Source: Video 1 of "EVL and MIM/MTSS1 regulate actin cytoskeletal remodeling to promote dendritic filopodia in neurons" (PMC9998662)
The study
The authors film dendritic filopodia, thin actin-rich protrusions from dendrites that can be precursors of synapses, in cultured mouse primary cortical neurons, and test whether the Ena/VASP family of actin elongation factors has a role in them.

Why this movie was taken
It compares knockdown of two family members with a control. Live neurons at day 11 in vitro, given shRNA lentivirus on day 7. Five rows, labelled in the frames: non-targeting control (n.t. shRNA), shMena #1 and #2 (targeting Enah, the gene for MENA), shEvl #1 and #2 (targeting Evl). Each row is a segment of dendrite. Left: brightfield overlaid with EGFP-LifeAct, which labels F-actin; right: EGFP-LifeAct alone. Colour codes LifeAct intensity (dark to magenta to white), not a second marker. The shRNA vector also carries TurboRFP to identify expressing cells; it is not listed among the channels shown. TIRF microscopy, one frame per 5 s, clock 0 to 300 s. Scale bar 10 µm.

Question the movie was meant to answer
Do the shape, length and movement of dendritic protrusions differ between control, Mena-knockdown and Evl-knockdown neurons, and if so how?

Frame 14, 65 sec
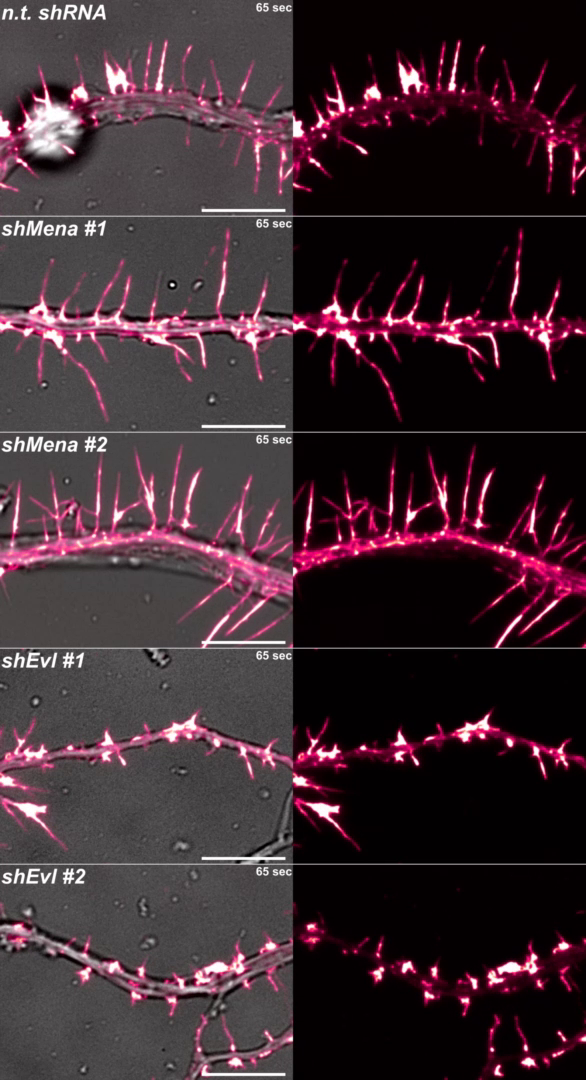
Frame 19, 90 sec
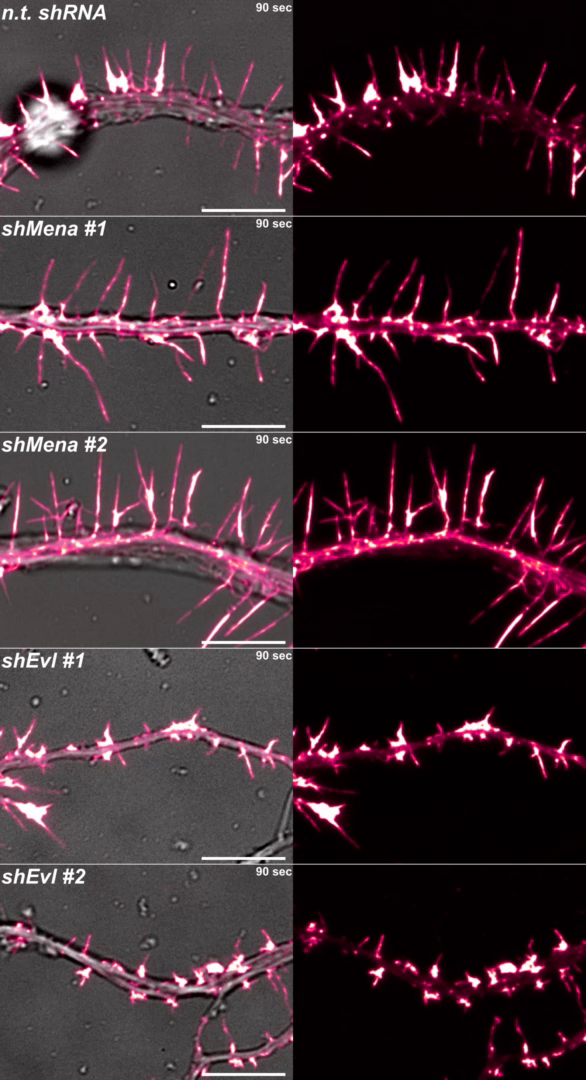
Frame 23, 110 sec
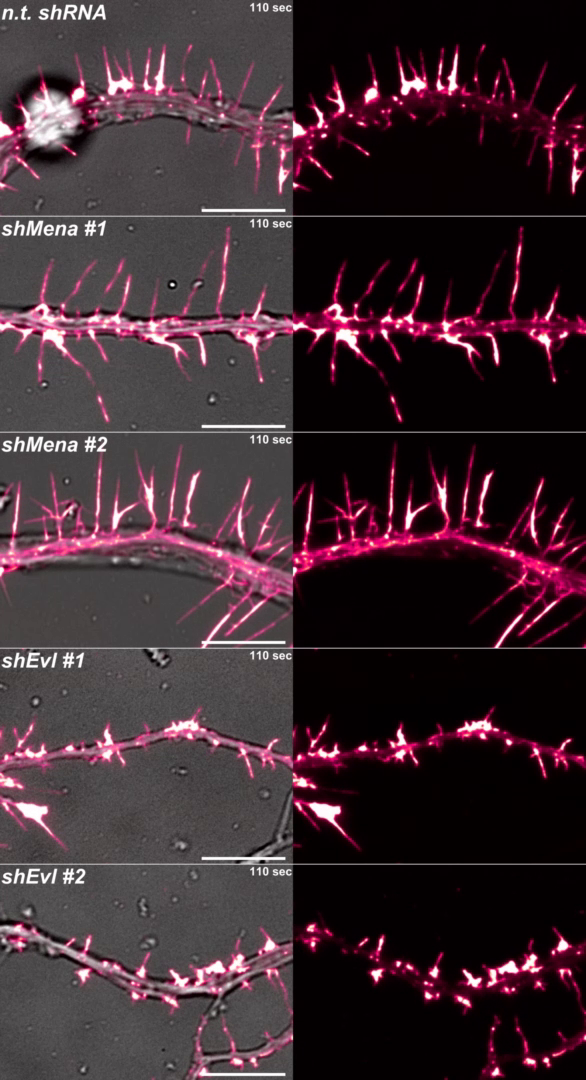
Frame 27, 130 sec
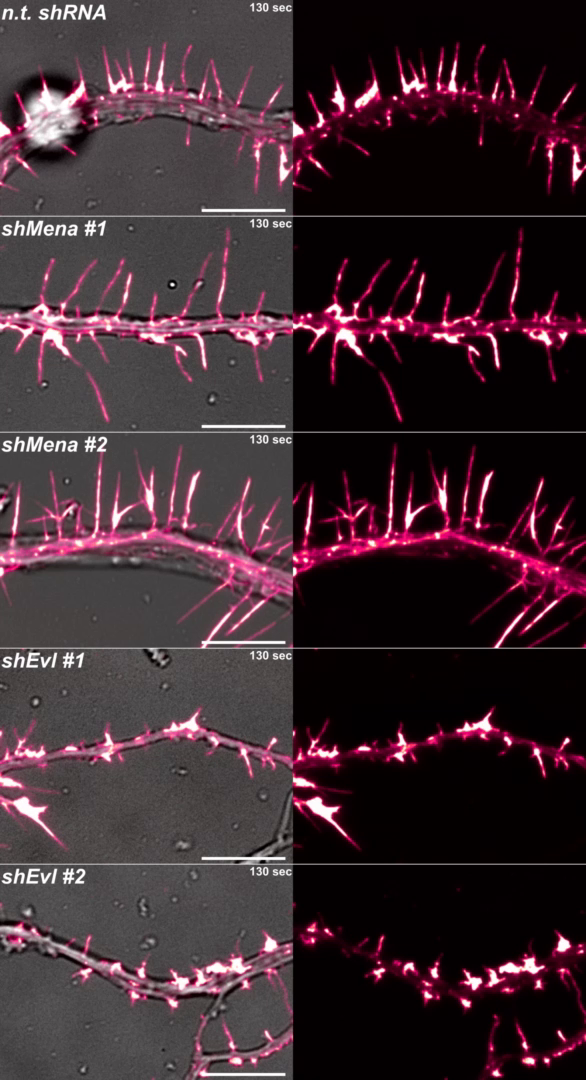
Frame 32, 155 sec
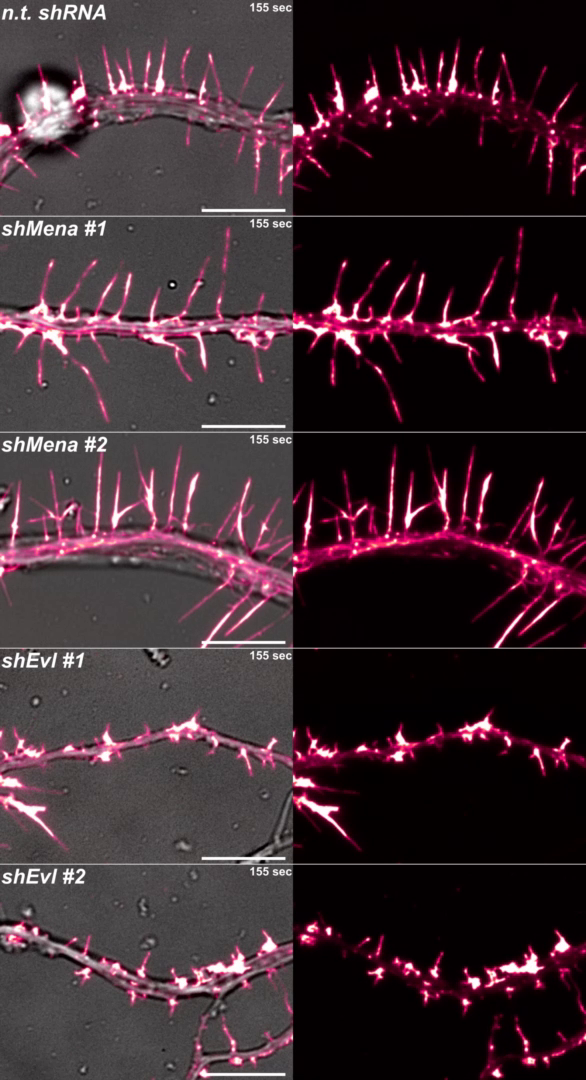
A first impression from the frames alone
Two filopodia become joined by a lasting F-actin bridge, then F-actin shifts between the limbs above and beside the junction. Seen: at 0-40 s the oblique limb of the forked filopodium points at its neighbour but looks weak or incomplete near it. Between about 75 and 110 s the two become linked by a dense oblique F-actin strut, forming an H shape that lasts to 300 s. A bright node forms where they meet. The strut looks at least as dense as the neighbour's own stalk below the node. Over the same period the slanted distal shaft above the node fades, and a second limb above the node later grows (about 185-260 s). Established: filopodia can branch, fuse laterally or simply cross. Inference: the junction may be mechanically real and may redirect rearward-flowing actin down the strut, so one limb starves while another is fed. The notes described the fading shaft and the growing limb separately and did not consider that a junction might link them. Crossing without fusion is the main alternative, and this is a single case.

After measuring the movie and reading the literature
Two filopodia touch or cross; no actin rerouting
Two thin neuronal protrusions that seem to become joined by an actin bridge during filming were already touching or overlapping at the start, and in this one case a faint line later continues the bridge beyond its neighbour, which fits crossing better than re-routing of actin but does not prove it.

The deciding tests (membrane height, photoactivation, laser cutting) cannot be made on this movie, and there is one event. What follows is therefore limited to this pair of filopodia.

On a Mena-knockdown dendrite the first reader saw a forked filopodium become joined to a slanted neighbour at 75-110 s, and proposed that the junction diverts actin, starving one limb and feeding another. The H shape is real and lasts to 300 s; the fading shaft and growing second limb are real. The late joining is not. With the display stretched, a dim strut reaches the neighbour, within the blur, in frame 1, and the bright node is there already. After about 100 s the inner part of the strut fills with actin, while its outer end stays dim until about 260 s.

No actin was followed through the junction. Patches in the strut move toward the left stalk at about 0.02 um/s, ordinary inward flow for a branch of the left filopodium. The shaft starts fading at about 55 s, while the strut dims, and detrended correlations are near zero.

From about 200 s a thin line lies beyond the neighbour, within 1 degree and 0.05 um of the strut axis. I infer that the branch crosses its neighbour (0.55). The line is mostly brightfield, so a chance process is possible.

Several measurements go the other way. The strut straightens somewhat, and the node's centroid shifts 2-3 px at one height at 225-250 s. Raw limb correlations are strong and opposite. Two of three joined segments change more than all nine unjoined ones. In Video 2 an EGFP-EVL neuron carries an H for 300 s with no visible overshoot and a bent stalk, which looks like a real junction. A junction without rerouting (0.3) is thus a serious rival; rerouting itself is at 0.07.

The shape is not confined to Mena loss: it appears in the EGFP-EVL row and, in the last 15 s, in the EGFP-only row of Video 2, two of three rows. Frequencies were not compared.

The source paper draws the closed outline in Fig. 1G, with no comment found, and counts forked filopodia in Fig. S3. Contacts between dendritic filopodia were already described with nectin, cadherin and ZO-1 (PMC3788765). What is left as new is one finely timed example of a known kind of contact.

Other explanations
1) Real junction (adhesion, or a continuous membrane) at the node without crossing and without shown rerouting: 0.3. For: the node stays for 300 s, strut straightens, the Video 2 EGFP-EVL H looks like a junction, and dendritic filopodia-filopodia adhesions are published. Against: collinear line beyond the node; no adhesion marker; right filopodium stays within about 0.5 px at three of four heights. 2) Junction that diverts rearward actin down the strut, starving one limb and feeding the other (reader's idea): 0.07. For: slow opposite trends; larger changes in the joined pair; flow in the strut runs away from the node. Against: link and node pre-exist, no feature followed through the dim segment, fade begins while the strut dims, near-zero detrended correlation. It is not disproved. 3) Chance alignment, line being an unrelated process or a new branch from the node: 0.2 for this detail; if so, crossing loses its best evidence. 4) Display effect: a saturating colour map makes an existing dim strut look incomplete; accounts for the late-link impression. 5) Consequence of Mena loss: no support, since similar shapes occur in an EGFP-only and an EGFP-EVL neuron; frequencies were not compared.

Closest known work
PMC3788765 (opened by keyword passages) is the nearest: dendritic filopodia of cultured rat hippocampal neurons transiently contact each other, with beta-catenin, nectin, cadherin and ZO-1 at contacts. Same: filopodia-filopodia contacts on dendrites. Different: time-lapse every 30 min with EGFP, no actin flow. PMC2910478 (opened): lateral filopodia of melanoma cells collide and merge; inside a lamellipodium, not free protrusions. PMC5478281 (not opened, search result only): axon shafts zipper and unzip. PMC9998662 (source, opened): forked filopodia, rearward flow. Left as new: only one 5-s-interval LifeAct example of a contact or crossing held for 300 s. No paper was found on actin diverted between filopodia, in seven searches.

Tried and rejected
The far-side line was ambiguous in the LifeAct panel alone and absent in a red-minus-green image; it is clear only in the overlay, hence 'mostly brightfield'. Raw limb correlations are set aside as slow trends after detrending, though detrending could also remove a slow real exchange. Block correlation in the kymograph is coarse (peaks about -2, -3 and -4 to -5 half-pixels at lags 1-3); only direction and rough speed are used. A first slope fit was disturbed by a brightfield particle and replaced by a background-subtracted fit. Not run: counting bridges per condition; looking for a far-side line at other H shapes.

